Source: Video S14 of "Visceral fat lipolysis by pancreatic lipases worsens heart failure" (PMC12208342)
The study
The authors examine what digestive enzymes from the pancreas do to fat tissue and the heart, using patient data, mice and cultured cells. In the cell work they expose cells to a porcine pancreatic lipase extract (PPLE), which contains lipases and phospholipases, with or without enzyme inhibitors.

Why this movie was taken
It is one of a set comparing differentiated 3T3-L1 adipocytes left untreated, given PPLE, or given PPLE with an inhibitor. Here PPLE is given with varespladib sodium (var-Na), a phospholipase A2 inhibitor. Single merged panel: grey, transmitted light; green, LipidTOX Green, staining neutral lipid in lipid droplets; magenta, TO-PRO-3, a dye that enters cells whose membrane is permeable. Live confocal imaging, 20x objective, one frame every 3 min; printed clock 00:00 to 07:00 (h:min). No scale bar.

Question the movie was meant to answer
With the phospholipase inhibitor present, do the lipid droplets and the TO-PRO-3 signal change during exposure to the extract, and if so when and in which cells?

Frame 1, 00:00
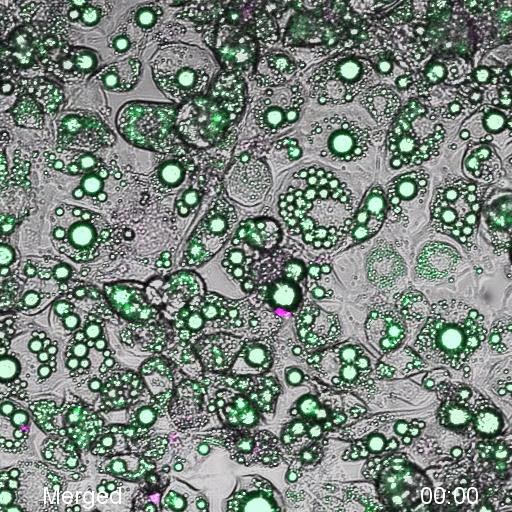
These differentiated 3T3-L1 adipocytes store triglyceride in droplets, each wrapped in a phospholipid monolayer and coat proteins that control access by the cell's own lipases. LipidTOX shows a mixed population: some cells hold one dominant droplet among smaller ones, others hold rings of medium droplets around a clear centre, probably the nucleus, and some contain only fine droplets. Flat, lipid-poor cells between them are probably incompletely differentiated.

An intact plasma membrane should keep extracellular pancreatic lipase away from this store. Phospholipase A2 could breach that barrier by cutting membrane phospholipids into fatty acids and membrane-disturbing lysophospholipids; lipase could then reach the triglyceride and release more fatty acid. Varespladib should block the phospholipase step, so the experiment asks whether the membranes and droplets then survive the rest of the extract, assuming this is the inhibitor movie.

At the start, most adipocytes still exclude TO-PRO-3 and retain sharply bounded droplets. A few cells are already permeable: the brightest signal is a compact body, probably a nucleus, pressed against a large droplet near the centre, with smaller spots toward the lower edge and faint staining in some granular patches. This single frame cannot tell whether these cells died during culture and handling or from very early enzyme action.

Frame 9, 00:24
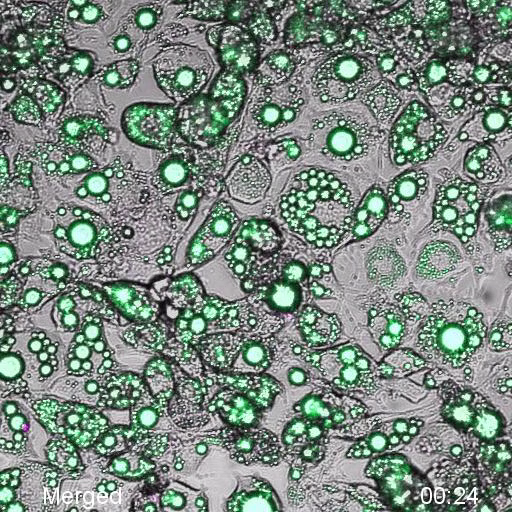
The adipocytes keep their membranes and fat stores through these 24 minutes: no new cell takes up TO-PRO-3, and large droplets and rings of medium droplets keep their size and sharp edges. LipidTOX brightens until about 00:18 and then levels off. Untreated adipocytes in a companion movie brighten too, so the stain is probably still loading, rather than the cells making fat.

Conditions then change abruptly. The TO-PRO-3 area stays nearly steady to 00:18 and falls by about 80% by 00:24, although one spot at the left persists. In the same minutes the clear, rounded structure between two adipocytes left of centre crumples and darkens, and gaps beside nearby cells widen. Companion movies with the extract show a similar jolt at 00:18–00:24, so the extract or its medium probably reaches the cells only now. The cells' survival so far therefore says little about varespladib.

So sudden a loss does not suit gradual bleaching. Dilution of the dye, a slight focus change or detachment of the dead remnant fits better, perhaps with nucleases from the crude extract. The shape changes may reflect disturbance by the added fluid, contraction or loosened attachment, without detectable permeabilization.

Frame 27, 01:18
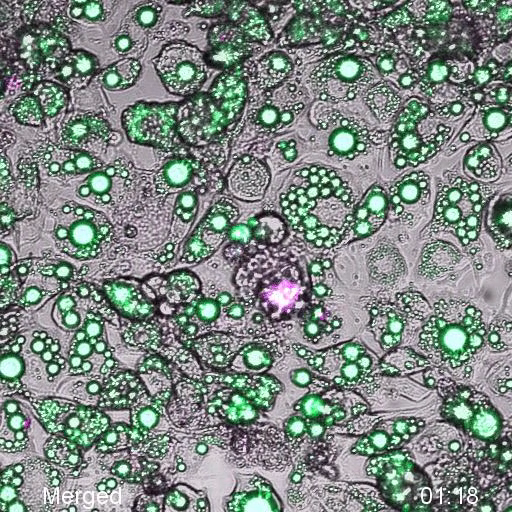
Lipase now appears to be digesting fat first in cells that already took up TO-PRO-3 at the start, so their breached membranes probably admitted the enzyme. A granular, faintly stained cell near the lower edge goes first: between about 00:48 and 01:00 its droplets lose LipidTOX and leave granular residue with faint TO-PRO-3. A smaller cell beside it loses its droplets in the same minutes.

At the centre, droplets around the initially permeable body fuse by about 00:51, suggesting loss of their stabilizing coats. The big droplet turns ragged and mottled, and between 01:00 and 01:18 its LipidTOX gives way to TO-PRO-3, while coarse granular material builds up beside it. This TO-PRO-3 occupies the former droplet, so it is probably not a nucleus: the cationic dye may bind released fatty acids or their soaps.

Two cells just below show brief TO-PRO-3 staining around 01:00–01:12, and the droplets of the left one merge; another to the right follows. Fatty acids from the first cell may be injuring them. TO-PRO-3 also appears at the upper left edge by 01:12.

Most adipocytes remain intact. Varespladib may thus spare membranes without stopping lipase where they fail, though a single movie cannot prove this.

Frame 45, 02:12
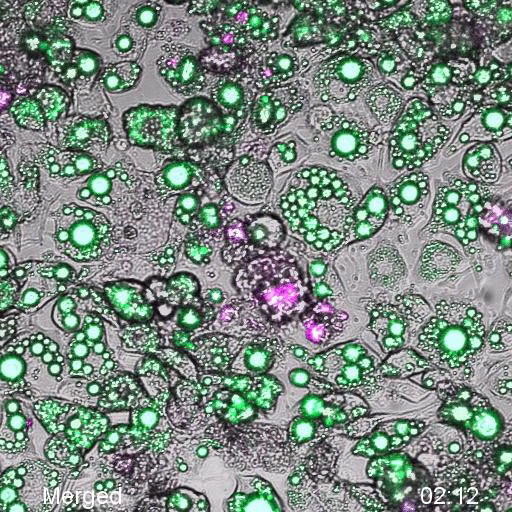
Membrane failure and fat digestion now spread from cell to cell around several foci. The elongated adipocyte left of the first dead cell shows the order best. A compact TO-PRO-3 spot, probably its nucleus, appears between its droplets by 01:36 and fades by about 02:03, while its outline dissolves and its droplets merge but keep LipidTOX.

Droplets themselves convert later and quickly. The one beside the clear round body swaps LipidTOX for TO-PRO-3 within about 9–18 minutes, and droplets below and right of the first cell follow. Lipase products, probably fatty acids, would explain this better than DNA.

New foci arise at the right edge and near the top, where a droplet converts by 01:45 and neighbours then gain compact spots. Below it, a cell's fine droplets coalesce into one large droplet between 02:03 and 02:12.

Released fatty acids could permeabilize neighbours without phospholipase A2, so any varespladib protection now looks partial. Many adipocytes, including the large ring cell, remain intact.

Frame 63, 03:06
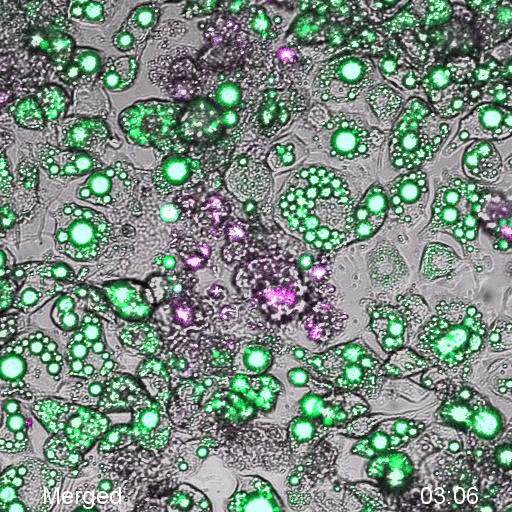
Digestion now advances mainly leftward from the central focus, and the droplets convert one after another within about 9–18 minutes each. The droplet next to the earlier converted one turns mottled at 02:21 and carries TO-PRO-3 by 02:30; those below it follow by 02:39, leaving granular residue that probably contains fatty acids or their soaps.

Membrane failure again precedes conversion. Left of this front, two droplets merge by 02:39 as a compact TO-PRO-3 spot, probably the nucleus, appears below; the spot fades by 03:06 while the fused droplet pales but persists. Right of the first dead cell, a spot present by 02:21 precedes conversion of the lower droplet by 03:06.

The clear round body collapses abruptly after 02:57, probably by rupture. The upper focus also leaves granular remains, and another droplet there converts.

The large ring cell stays intact beside the front, so proximity alone does not decide vulnerability. Farther right, a large droplet becomes irregular without TO-PRO-3, possibly losing its coat.

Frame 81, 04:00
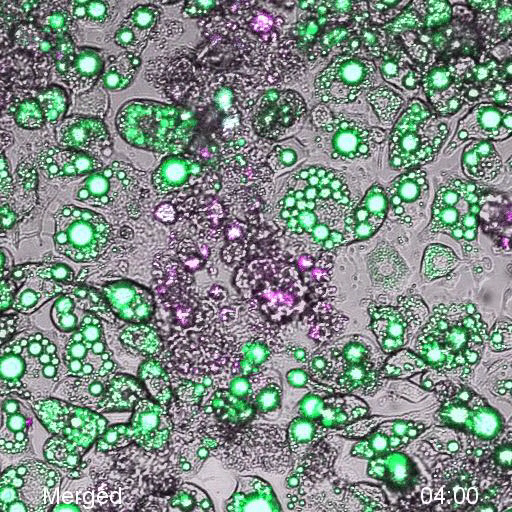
The central and upper foci are now joining, as membrane failure reaches the cells between them. The fine-droplet cell beside the large ring cell loses its outline by 03:24, and a compact TO-PRO-3 spot, probably its nucleus, appears by 03:27, shrinks and fades by 04:00. Its small neighbouring droplet also disintegrates. Above it, a dark, rounded cell breaks up with a brief TO-PRO-3 spot, and the adjoining droplets then deform and pale.

Where membranes have already failed, conversion stays fast. Droplets flanking the first dead cell and one at the top pass through a mixed LipidTOX/TO-PRO-3 stage before TO-PRO-3 dominates, within about 9–18 minutes. This overlap suggests lipase products, probably fatty acids, accumulate as triglyceride disappears.

The ring cell largely keeps its droplets despite losing that neighbour. Farther right, the irregular lipid body, a single smooth droplet until about 03:00, splits into two ragged bodies among smaller droplets. The cell still excludes TO-PRO-3, so its outer membrane has not detectably failed. Early damage to the droplet coat, or remodelling by the cell's own lipases, could fragment the droplet this way.

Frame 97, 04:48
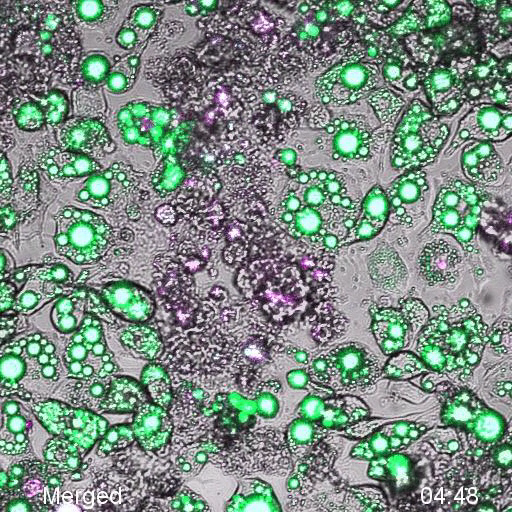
Injury now reaches cells that had resisted the front. The ring cell still excludes TO-PRO-3, but several of its medium droplets fuse into a large one by 04:18, a second grows by about 04:27, and its clear centre turns granular, so its droplet coats may be failing before its membrane. The large oval cell on the upper left of the front coarsens its fine droplets by 04:33, then shows a central TO-PRO-3 spot by 04:39, probably the nucleus; the big droplet below it then deforms.

An adipocyte right of the lower front fuses two droplets by 04:06 and shows a TO-PRO-3 spot from then until about 04:48, yet keeps its LipidTOX. The small fine-droplet cell farther right loses its sharp outline and gains a similar spot by 04:33, which shrinks as it brightens to 04:48, like a condensing nucleus. Its equally lipid-poor neighbour, nearer the front, survives. Death therefore does not simply follow distance; enzyme throughout the medium may be acting on unequally susceptible cells.

Older casualties keep converting: a droplet at the upper focus by 04:15–04:24, another below the centre by 04:48. At the upper left more droplets give way to residue, and a cell at the lower left gains a TO-PRO-3 spot.

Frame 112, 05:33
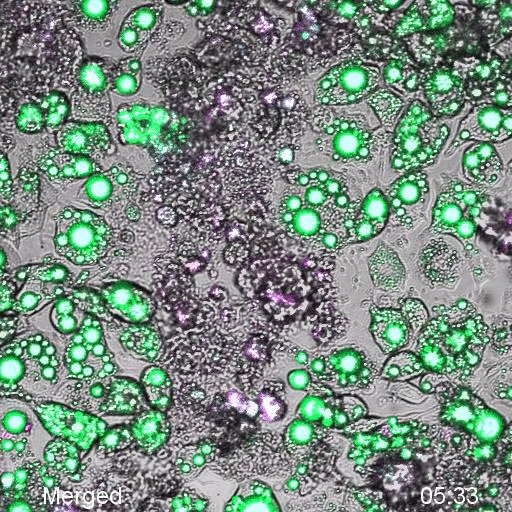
Digestion now finishes off cells whose membranes or droplets had already failed, while a new focus at the lower right spreads. There, a large droplet breaks up by 05:03 and passes through a mixed LipidTOX/TO-PRO-3 stage to granular residue. The adjoining elongated adipocyte then fuses its droplets by 05:12–05:18, before it loses its outline and gains faint TO-PRO-3 by 05:33. The fused droplets below the centre hold LipidTOX until 05:03, then convert by 05:24–05:33.

The oval cell's nuclear spot fades by about 05:12 as the big droplet below it disintegrates. The small fine-droplet cell farther right also loses its spot, by about 05:09, yet keeps its droplets, so permeability does not guarantee immediate lipolysis.

The ring cell stays nearly unchanged after its fusion, still without TO-PRO-3. Two adipocytes to its right and lower right also merge droplets without visible TO-PRO-3. Coalescence can thus precede detectable permeabilization, perhaps through early membrane stress or the cells' own remodelling.

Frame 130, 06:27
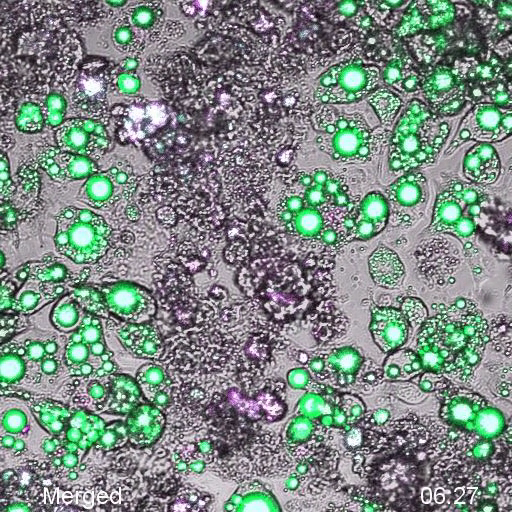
Lipase now clears fat from cells whose membranes failed earlier, and the lag varies widely. The elongated adipocyte at the lower right keeps a brief TO-PRO-3 spot to about 05:51, then most of its lipid becomes granular residue by about 06:00; a droplet at its edge turns mottled only at 06:27. The small fine-droplet cell farther right, whose nuclear spot had faded, gradually loses LipidTOX and gains faint granular TO-PRO-3, while its lipid-poor neighbour survives. Permeability therefore delayed, rather than prevented, its lipolysis.

On the upper left, the fused, distorted droplets beside the front gain TO-PRO-3 from about 05:45, and the neighbouring cell's large droplet is in the mixed stage by 05:48, again probably through fatty acids.

The ring cell finally takes up TO-PRO-3: its granular centre stains from 06:12 and brightens to 06:27, about two hours after its droplets first fused. Coalescence may thus be an early sign of injury. Several adipocytes at the left now also merge droplets, most without visible TO-PRO-3, so protection looks incomplete.

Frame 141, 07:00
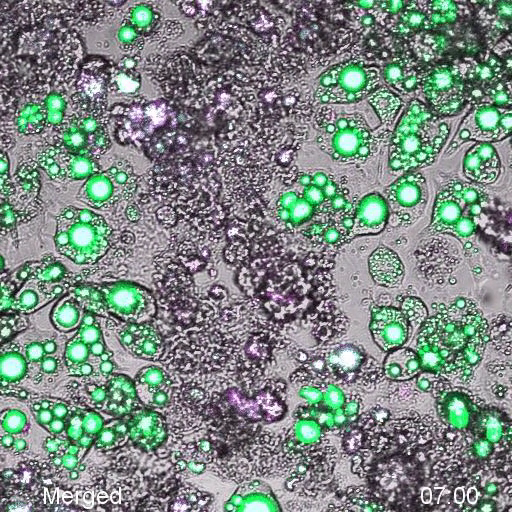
Membrane failure and lipolysis are still spreading at 7 h, and the ring cell now follows the usual order: its TO-PRO-3 spot peaks at about 06:36, shrinks and fades by 07:00 as its droplets shift and fuse. This strengthens the idea that its earlier coalescence was a sign of injury. In the cluster below the centre, cell outlines dissolve and droplets deform around a brief TO-PRO-3 spot at 06:36–06:48. The droplet above them, in the adipocyte whose TO-PRO-3 spot had faded by about 04:54, reaches the mixed LipidTOX/TO-PRO-3 stage by 06:54–07:00, so digestion there lagged permeabilization by more than two hours.

A flat, lipid-poor cell nearby gains faint TO-PRO-3 by 06:48, so a cell need not hold much fat to become permeable; outside fatty acids or enzymes could injure it. At the lower right, two large droplets lose their round shape from 06:33 without visible TO-PRO-3, perhaps because lipase products stiffen their surface.

Many adipocytes on both sides still keep sharp droplets and exclude TO-PRO-3. LipidTOX still covers about three quarters of its peak area, against about 30% in the companion movie that is probably without inhibitor. That fits slower fat loss with varespladib, but protection is incomplete and each condition is one field.

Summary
Adipocytes shield their triglyceride from outside enzymes with two barriers: the plasma membrane and each droplet's phospholipid-protein coat. Here both fail cell by cell. An abrupt change at 00:18–00:24 probably marks arrival of the extract; no new cell takes up TO-PRO-3 before then. By 01:00 a granular cell near the lower edge has lost LipidTOX, and by 01:18 the large droplet next to the initially permeable central body carries TO-PRO-3 instead. From about 01:30 the usual order is a brief compact TO-PRO-3 spot, probably the nucleus, with dissolving outlines and merging droplets. Droplets then swap LipidTOX for TO-PRO-3, often within 9–18 minutes once started, and leave granular residue, although the wait after permeabilization can exceed two hours. Lipase entering through failed membranes would explain this, with fatty acids probably accumulating and injuring neighbours. The central and upper foci join around 04:00, a lower-right focus spreads from about 05:00, and by 07:00 residue runs through the middle of the culture. Many adipocytes on both sides keep their LipidTOX, although several have coarser droplets.

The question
Yes, both signals change, but only in some cells. LipidTOX is lost first near the lower edge (01:00) and in the central cell (01:18), then around joining foci (04:00), at the lower right (05:33) and on the upper left (07:00), while many lateral adipocytes retain stained droplets. By 07:00 LipidTOX still covers about 77% of its peak area, against about 30% in the companion movie that is probably extract alone and about 97% with the lipase inhibitor orlistat. Companion movies fill the untreated, extract-alone and orlistat places in the file order, which supports this being S14. Varespladib thus seems to slow fat loss without stopping it, and first permeabilization is not clearly delayed. One field per condition, differing in cell density and display, cannot give the effect's size. Strong TO-PRO-3 peaks near 03:36 and then falls while cells keep failing, and it also occupies former droplets, so its total does not count dead cells.

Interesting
1. Droplets fuse before detectable TO-PRO-3 entry: in the ring cell from 04:18, with TO-PRO-3 only from 06:12. This could be early coat injury or normal remodelling. I am confident of the order in that cell, unsure of the cause. Test: image tagged perilipin with a more sensitive permeability dye, with and without extract.

2. TO-PRO-3 spots in probable nuclei shrink and fade within about 35–50 minutes, but the dye later occupies former droplets. Nucleases in the extract may remove DNA, while fatty acids or soaps bind the cationic dye. I am fairly confident of the pattern, less so of the chemistry. Test: add a nuclear label and DNase inhibitor, mix dye with fatty acids, and map lipids by Raman imaging.

3. Death spreads from foci yet skips cells: of two similar lipid-poor neighbours, the one nearer the front survives to 07:00. Released fatty acids may spread injury among unequally susceptible cells. I am moderately confident. Test: add albumin to bind fatty acids and map death times.

